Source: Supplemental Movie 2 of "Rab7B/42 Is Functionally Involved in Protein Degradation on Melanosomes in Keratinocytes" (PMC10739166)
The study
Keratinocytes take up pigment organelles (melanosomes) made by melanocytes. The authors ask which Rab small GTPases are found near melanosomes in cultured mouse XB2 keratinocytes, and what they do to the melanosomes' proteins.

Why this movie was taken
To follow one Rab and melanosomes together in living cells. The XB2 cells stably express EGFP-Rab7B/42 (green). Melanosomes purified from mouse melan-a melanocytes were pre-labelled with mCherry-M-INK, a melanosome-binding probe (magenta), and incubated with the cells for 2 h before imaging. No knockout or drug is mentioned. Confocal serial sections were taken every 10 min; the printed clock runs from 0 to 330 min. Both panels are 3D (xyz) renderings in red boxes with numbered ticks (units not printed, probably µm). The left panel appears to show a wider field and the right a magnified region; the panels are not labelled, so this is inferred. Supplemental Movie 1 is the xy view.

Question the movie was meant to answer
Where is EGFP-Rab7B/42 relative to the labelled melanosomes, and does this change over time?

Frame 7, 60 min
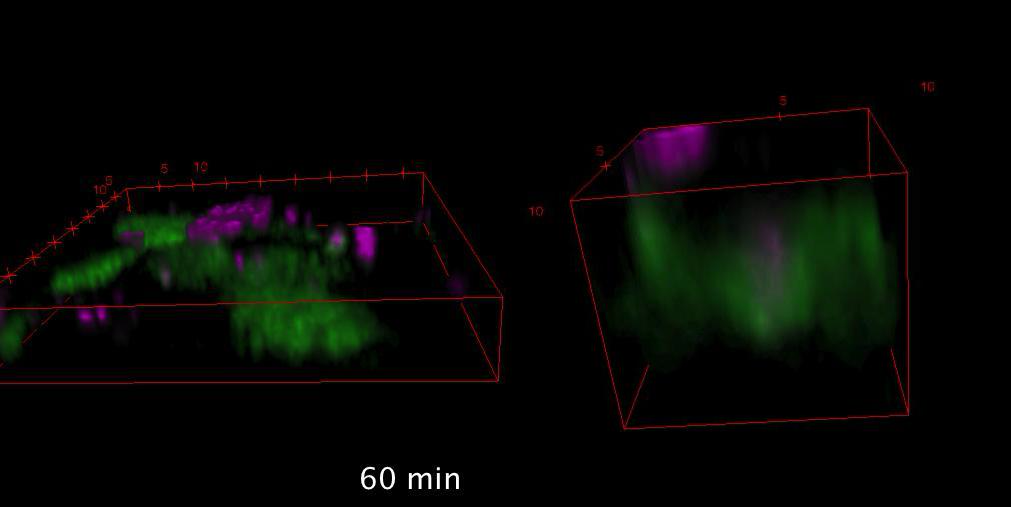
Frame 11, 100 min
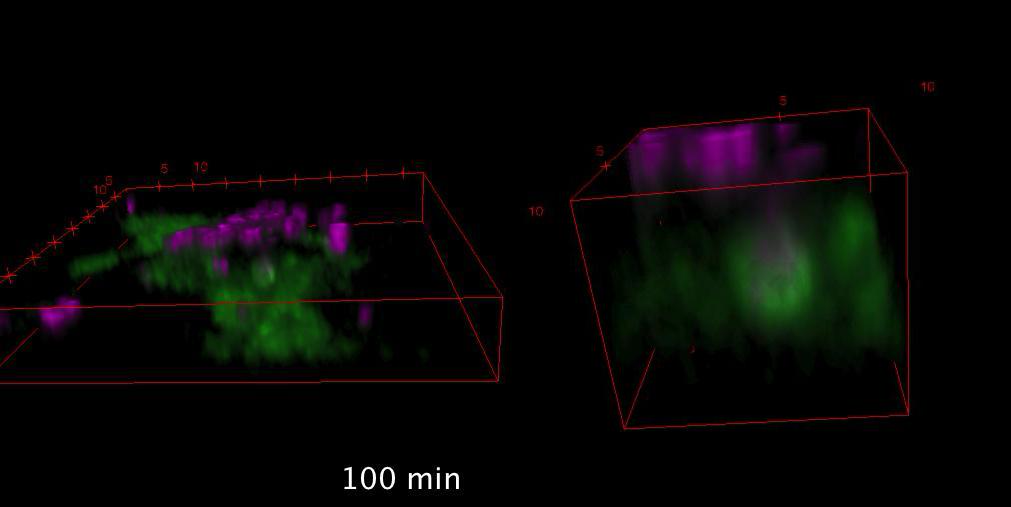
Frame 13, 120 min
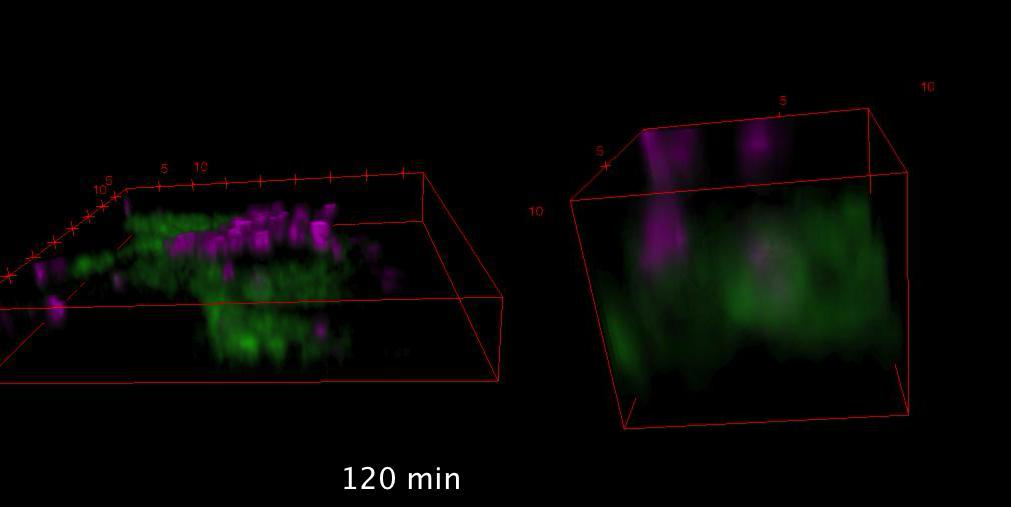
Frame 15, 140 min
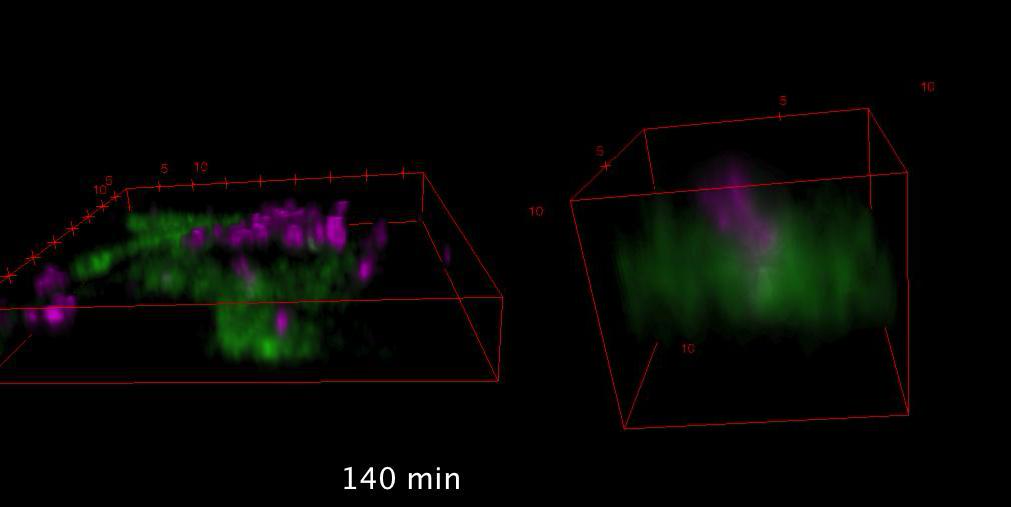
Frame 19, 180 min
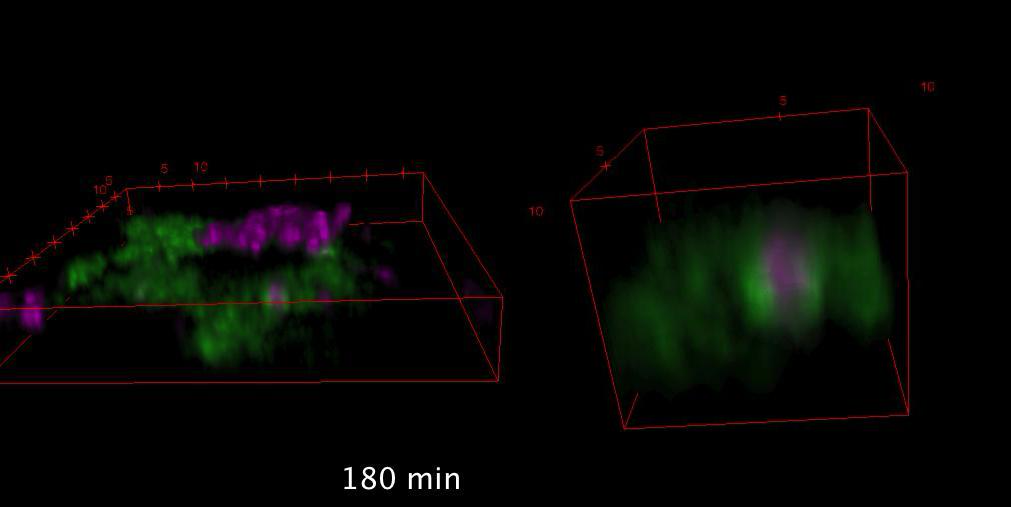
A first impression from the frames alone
Rab7B/42 builds up slowly on one engulfed melanosome, slips back, then becomes lasting. Frames: the melanosome is inside the Rab-containing volume from 30 min without obvious enrichment. A cup forms by 100 min, loosens at 110-120 min, and Rab walls then flank the M-INK core from 150 min to the end. The companion single plane (earlier notes) rises from about 1.3 to 2.3 times local cytoplasm. Knowledge: Rab conversion on many phagosomes takes minutes to tens of minutes. Inference: a lag of over an hour with a failed first attempt suggests a threshold or a late maturation step, not recruitment at entry. This is the central result and the study was designed to look for it; the lag and the reversal are the less expected parts.

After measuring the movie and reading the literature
Rab7B/42 gathers slowly; no setback above noise
In one cell, a green-tagged trafficking protein clearly gathered around two of the three swallowed pigment granules that could be followed, and the reported brief setback on one of them was no larger than changes at random places in the cell.

The first reader proposed that Rab7B/42 gathers on one swallowed melanosome only after a lag of over an hour, slips off at 110-120 min, then returns for good. The tests that would settle this (raw stacks, faster sampling, many timed uptakes, LAMP1 and other markers) cannot be run. I used the 3D movie and its xy companion, which show the same cell: three melanosomes, one cell, no replicate.

The slow gain on the reported melanosome is real. Its ring is 1.45 times local cytoplasm at 30-70 min, 1.67 at 80-100, 1.61 at 110-140, 1.71 at 150-180 and 2.15 at 200-330, while co-moving random positions stay at 1.2. The 3D ratio rises from 1.5 to 4.1, helped by dimming flanks, but inner green itself nearly doubles. The gain is clear in two of three melanosomes; the small third one shows no clear ring or ratio trend before it is lost at about 240 min.

The slip is not established. The xy drop is 0.06, matched by a quarter of random tracks; no largest-drop test is significant (p 0.15-0.33), and the upper melanosome climbs through that interval. Against my reading, the 3D ratio falls from 2.42 to 1.99, 3D inner green falls from 82 to 77, and the cup and ring look less distinct. Fixed-box 3D green rises instead. A small real loss cannot be excluded. Movement into brighter cytoplasm may explain the look, but equal movement later left a clear ring.

The lag is undecided on this melanosome: a thin ring is visible from about 40 min, early enrichment is borderline, and delayed and straight-line models fit equally. It is not general, since the upper melanosome is at 2.06 by 30-70 min. Nor is lasting gain general: that melanosome's ratio falls from 3.5 to 2.5 by the end, although its raw ring holds while cytoplasm brightens.

The paper already says that Rab7B/42 'gradually accumulated'. Fig. 4 shows 0-50 min without a plot; the other figures opened are fixed cells or blots. Hours-long maturation has precedent in retinal epithelial cells; macrophage Rab20 peaks in about 5 min; fading and return is known for a neutrophil lipid signal.

What is seen is a gain in two of three melanosomes. Its cause, whether vesicle docking or a maturation switch, is untested. Different rates between melanosomes are possible, but raw brightness supports this only weakly.

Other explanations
(1) Real partial loss at 110-140 min (about 12%). For: 3D ratio and inner green fall, cup and ring less distinct. Against: xy drop matched by 25% of null tracks, ring brightness kept, fixed-box 3D green rises, upper melanosome does not dip.
(2) Visible loosening from movement into brighter cytoplasm, tilt or defocus (plausible, about 60%, untested). For: 6.7-9.0 px per interval at 100-140 against about 3 px at 70-100; local cytoplasm 75 to 89; core magenta 142 to 115 at 120 min, recovering at 140. Against: equal speeds at 190-220 min left a clear ring.
(3) Lag then switch on this melanosome (about 20%, not excluded). For: break at 120 min slightly better, early enrichment borderline. Against: AIC gain only 0.6; the upper melanosome is already at 2.06 at 30-70 min.
(4) Cell-wide EGFP or display change as the whole cause (below 3%): null flat at 1.2.
(5) Flank dimming inflating the 3D rise: true in part; flanks fall from about 47 to 21-25, inner green also rises.

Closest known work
Nearest: PMC10739166 (source, opened): same cell, probe and gradual gain. Left as new: only a rough time course of 3 melanosomes and the failure to find the dip.
PMC10379423 (opened at matched passages, review): cites the source for Rab7b on melanin compartments; says the other fixed-time studies did not assess dynamics; gives no time course in the passages read.
PMC12346425 (opened at matched passages): states from earlier work that fed photoreceptor fragments overlap most with Rab5 at 4 h, Rab7 at 6 h and lysosomes at 24 h in retinal epithelial cells; hours-long maturation is ordinary; fixed populations, not Rab7B on one compartment.
PMC3335809 (opened at matched passages): Rab20 is gradually recruited to macrophage phagosomes, peaks about 5 min after entry and leaves; same kind, much faster.
PMC12444860 (opened at matched passages): a PIP3 reporter fades and returns on about 12% of neutrophil phagosomes; a precedent for reversal, but a lipid signal over minutes.
PMC11942325, PMC8487646 (not opened, search openings only): Rab7b in other settings.

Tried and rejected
First automatic track of the upper melanosome jumped to another cluster; hand seeds used. Those centres used some green and could favour bright spots; re-centring on magenta alone gave nearly the same values. First 3D track jumped to neighbouring magenta at 110, 130 and 150 min and made false dips; corrected in a check. The size of the xy dip depends on the background annulus (1.73 to 1.57 narrow, 1.66 to 1.61 wide). A fixed box on the neighbouring cell was not used for bleaching because cells move. No repeated frames in the 3D panel. Earlier wording that the setback 'is noise' was narrowed to 'not above noise'.

